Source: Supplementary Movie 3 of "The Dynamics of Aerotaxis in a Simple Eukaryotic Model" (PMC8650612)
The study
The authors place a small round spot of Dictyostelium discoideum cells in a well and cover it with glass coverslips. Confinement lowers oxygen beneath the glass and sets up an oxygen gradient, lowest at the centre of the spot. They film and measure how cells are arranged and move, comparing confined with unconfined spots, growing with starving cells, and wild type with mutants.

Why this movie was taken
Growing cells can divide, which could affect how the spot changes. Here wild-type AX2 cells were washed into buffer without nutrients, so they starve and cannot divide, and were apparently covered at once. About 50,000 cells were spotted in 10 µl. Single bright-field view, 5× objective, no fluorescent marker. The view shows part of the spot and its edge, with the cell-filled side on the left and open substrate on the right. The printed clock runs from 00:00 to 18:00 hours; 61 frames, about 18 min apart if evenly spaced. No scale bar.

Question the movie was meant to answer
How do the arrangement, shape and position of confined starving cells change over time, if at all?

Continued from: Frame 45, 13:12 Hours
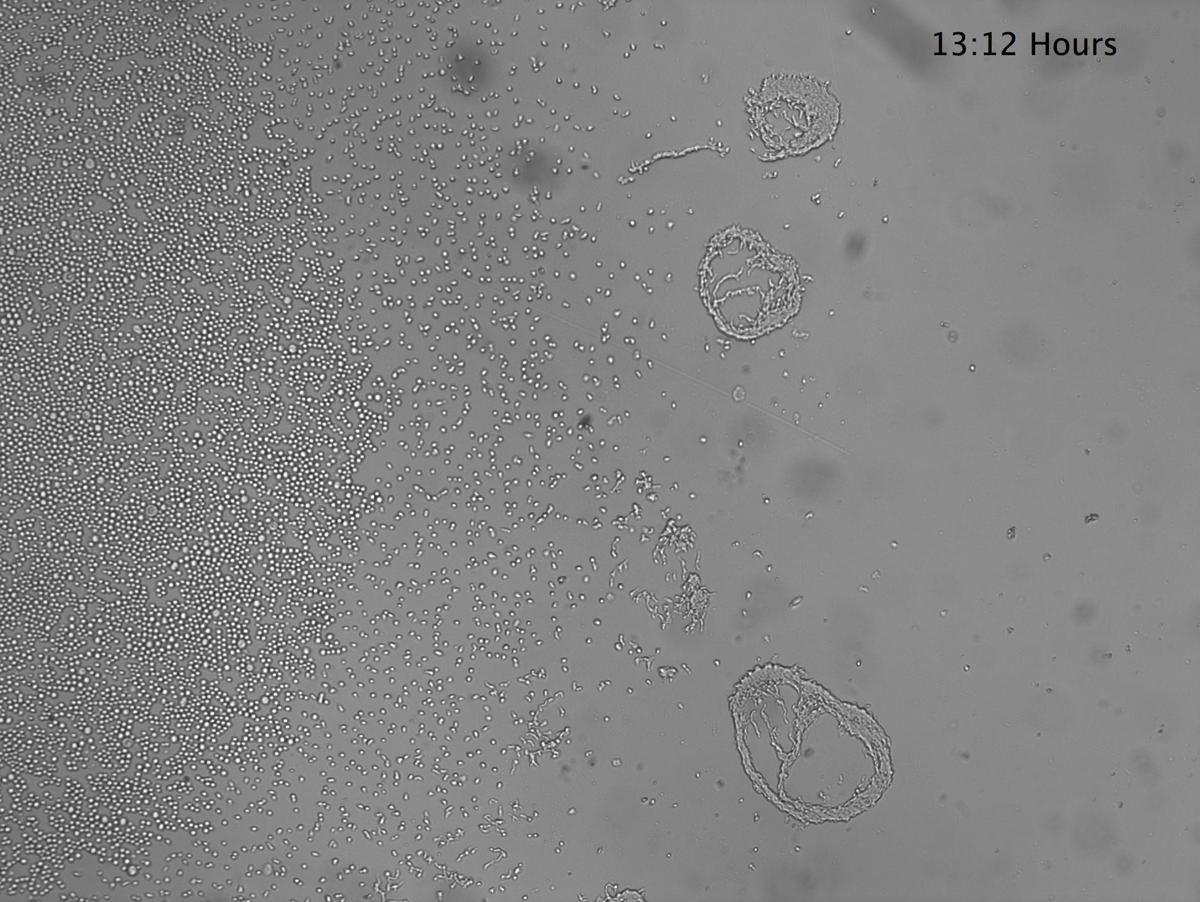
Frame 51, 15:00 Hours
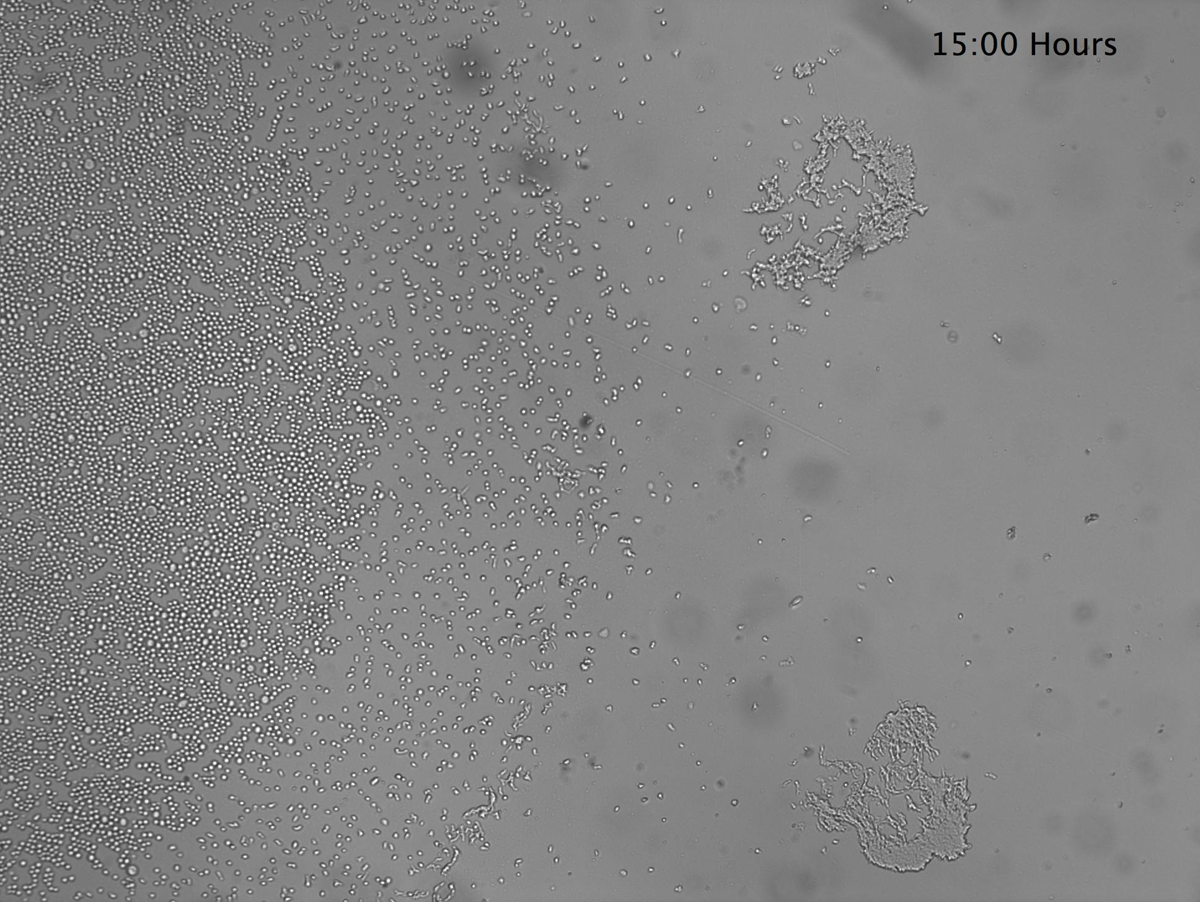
The rings are giving way to irregular, migrating sheets, and neighbouring groups are fusing. The lower ring pinches into two lobes by 13:30 and opens by 13:48, extending a tail toward the loose cluster behind it. That cluster is then no longer separate, so it was probably absorbed. The ring becomes a crescent, then by 14:24 a broad sheet with a dense outer edge. It stretches into lobes at 14:42 and regathers by 15:00, clearly farther out. Above, the trailing stream joins the top ring by 13:30 and is drawn in by 13:48. The middle ring meanwhile breaks open by 13:30, with most of its cells massed as a disc at one end, and contracts into a compact group by 13:48. It then elongates toward the top ring, which has also broken open, and by 14:42 the two join as one ragged, open group that moves farther out.

The outward stall I described was therefore temporary, and the rings are unstable. Mutual attraction probably brings groups together while oxygen guidance, or simply following leading cells, carries them outward; adhesion holds them loosely enough to rearrange. Small clusters in the sparse zone still come and go, and the rounded core remains unrecruited. No tips or slugs appear.

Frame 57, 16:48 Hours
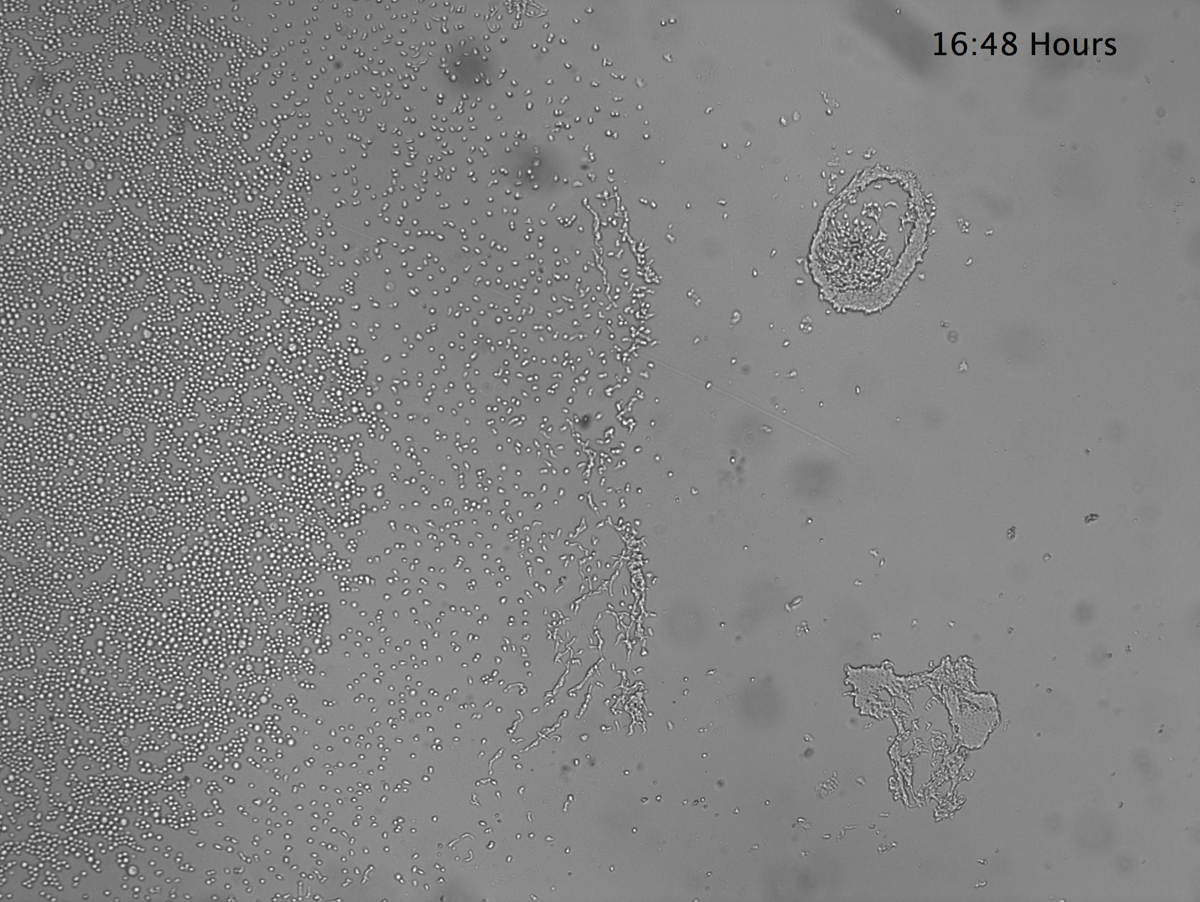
The sparse zone is now organising a second front. Cells along its outer edge gather into small strands by 15:18, a continuous strand runs along the lower stretch by 15:54, and by 16:12 a patchy band lies parallel to the rim and edges outward. Elongated cells already line up head to tail behind the lower stretch at 15:54, and by 16:48 distinct streams trail inward from it. Cells are therefore apparently following one another toward this front as it forms. My suggestion that these cells were too few to organise now looks wrong. Low oxygen may have slowed their development until they became cAMP-responsive later than the first band; renewed oxygen guidance could also contribute, and bright field cannot separate the two.

The fused upper group splits into pieces by 15:36 but regathers by 15:54 into a closed ring with cells arranged in swirls inside. The ring persists while loose cells crowd one side of its lumen, suggesting circulation within a cohesive rim. The lower group also fragments, regathers into a sheet by 16:30, then opens into lobes, moving mainly along the rim. Adhesion thus still permits repeated reassembly.

The rounded core remains unrecruited, and no tips or slugs appear.

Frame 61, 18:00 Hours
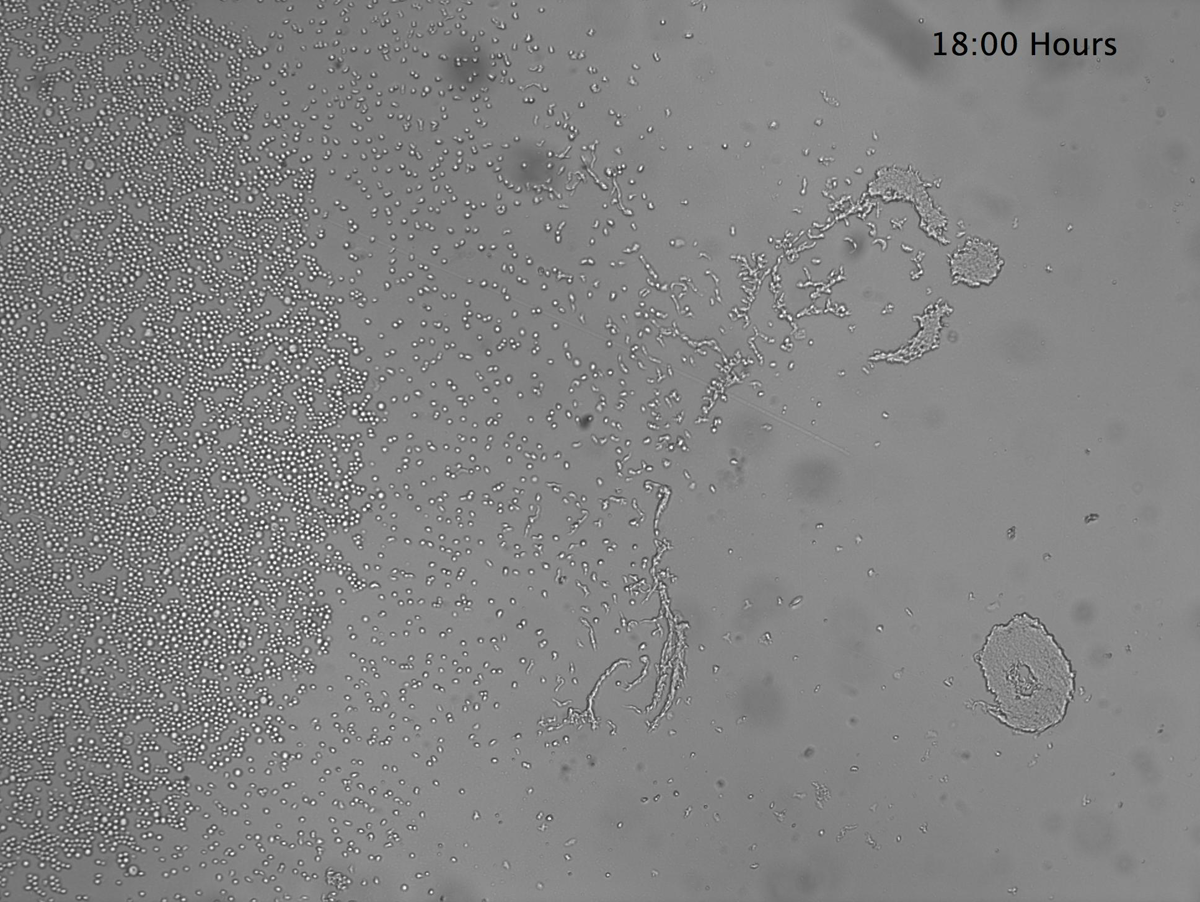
The second front is now responding to the older aggregates, which favours cell-to-cell attraction over oxygen guidance alone. In its upper stretch, cells elongate outward by 17:24, then by 17:42 form a stream angled along the rim into the upper ring, as expected if that ring emits cAMP. The link is brief: by 18:00 it has frayed into short chains, while the lower stretch gathers into long strands roughly parallel to the rim.

The upper ring bulges from 17:06, opens by 17:42 and splits into crescents, a small disc and loose strands, so the cohesive rim I inferred was short-lived. The bulging began before the stream reached it, so incoming cells did not start the breakup, though they may have added to it. The lower group instead drops its fragments' separateness, trails a tail by 17:42, and rounds into a hollow-centred disc clearly farther out.

The rounded core stays unrecruited and no tips or slugs appear. Starving cells thus form and advance a ring without division, but from about seven hours adhesion and cAMP signalling, neither measured here, probably break it into mobile, unstable aggregates.

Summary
Starving Dictyostelium amoebae under glass combine two collective behaviours: outward migration, probably guided by oxygen, and later mutual attraction. Respiration by crowded cells should deplete oxygen fastest at the spot's centre. From a carpet of irregular, often touching cells at 00:00, inner cells round up, space out and nearly stop moving within about an hour. Outer cells gather into patches inside the margin by 00:54 and a continuous band by about 01:30. The band advances to roughly the original rim by 05:42, after 02:24 at a steady four to five cell spacings per hour. It leaves a sparse zone of moving cells behind it and a core whose cells hold position but whose edge recedes inward.

From about 06:36 the band breaks into cohesive clumps, which become discs and streams by 08:24–09:00. This timing fits starvation-induced adhesion and cAMP relay, though neither is measured. The aggregates then hollow, split, fuse and re-form, drifting well beyond the original rim with a stall around 11–13 hours. From 15:18–15:54 sparse-zone cells organise a second, patchy front with streams behind it, which partly links to an older aggregate at 17:42. The core sends out no streams, and no tips or slugs appear.

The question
The movie answers this clearly for cell arrangement and position, but only partly for cause. Confined starving cells change greatly: they form an outward-moving ring without division (01:30–05:42), but do not keep it. The ring fragments by 06:54, and by 09:00 separate aggregates replace it, still moving outward at 15:00 and 18:00. Individual shape is resolved only coarsely: cells are irregular or elongated at 00:00, rounded in the core by 00:54, and mostly short ovals in the sparse zone by 05:42; elongated cells in streams return later. This is one spot, without oxygen readout or unconfined control. The study's growing-cell movie shows a comparable ring that is still continuous at 5 hours, but it ends there, before the stage at which this one fragments. Together they cannot prove oxygen guidance or show that division stabilises a ring. In another starving assay the ring stopped and dispersed after a few hours, and aggregates came only around 10 hours (PMC8378850); here the ring kept its pace until it clumped.

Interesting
1. The second front forms about 14 hours after the first. Low oxygen may delay development, or cells may respond to signals from older aggregates. I am sure it forms, but unsure why. Imaging a cAMP reporter with an oxygen sensor, and repeating in cAMP-signalling mutants, could separate these.

2. Aggregates stay flat, hollow and unstable instead of progressing to tipped mounds or slugs. Under several millimetres of buffer, development stops at the loose aggregate unless oxygen is raised (PMC3515798), so limited oxygen is a good candidate; the low ceiling may also prevent piling up. In the study's movie of aggregation-competent cells, confined aggregates likewise shed crescents and rings that travel outward. I am confident of the instability, but rotation remains a guess. Faster imaging of sparsely labelled cells, with varied ceiling height and separately controlled oxygen, would test this.

3. The core stays unrecruited, and its even packing at 05:42 gives way to touching groups and irregular gaps by 10:48, which persist to 18:00. Core cells also round up and become still in the growing-cell movie, so stilling follows confinement, not starvation alone. The gaps could reflect weak residual motility, local adhesion or cell death. I am fairly sure of the change, not its cause. Viability dye, cell tracking and uncovering the spot to restore oxygen would distinguish dormant from dying cells.

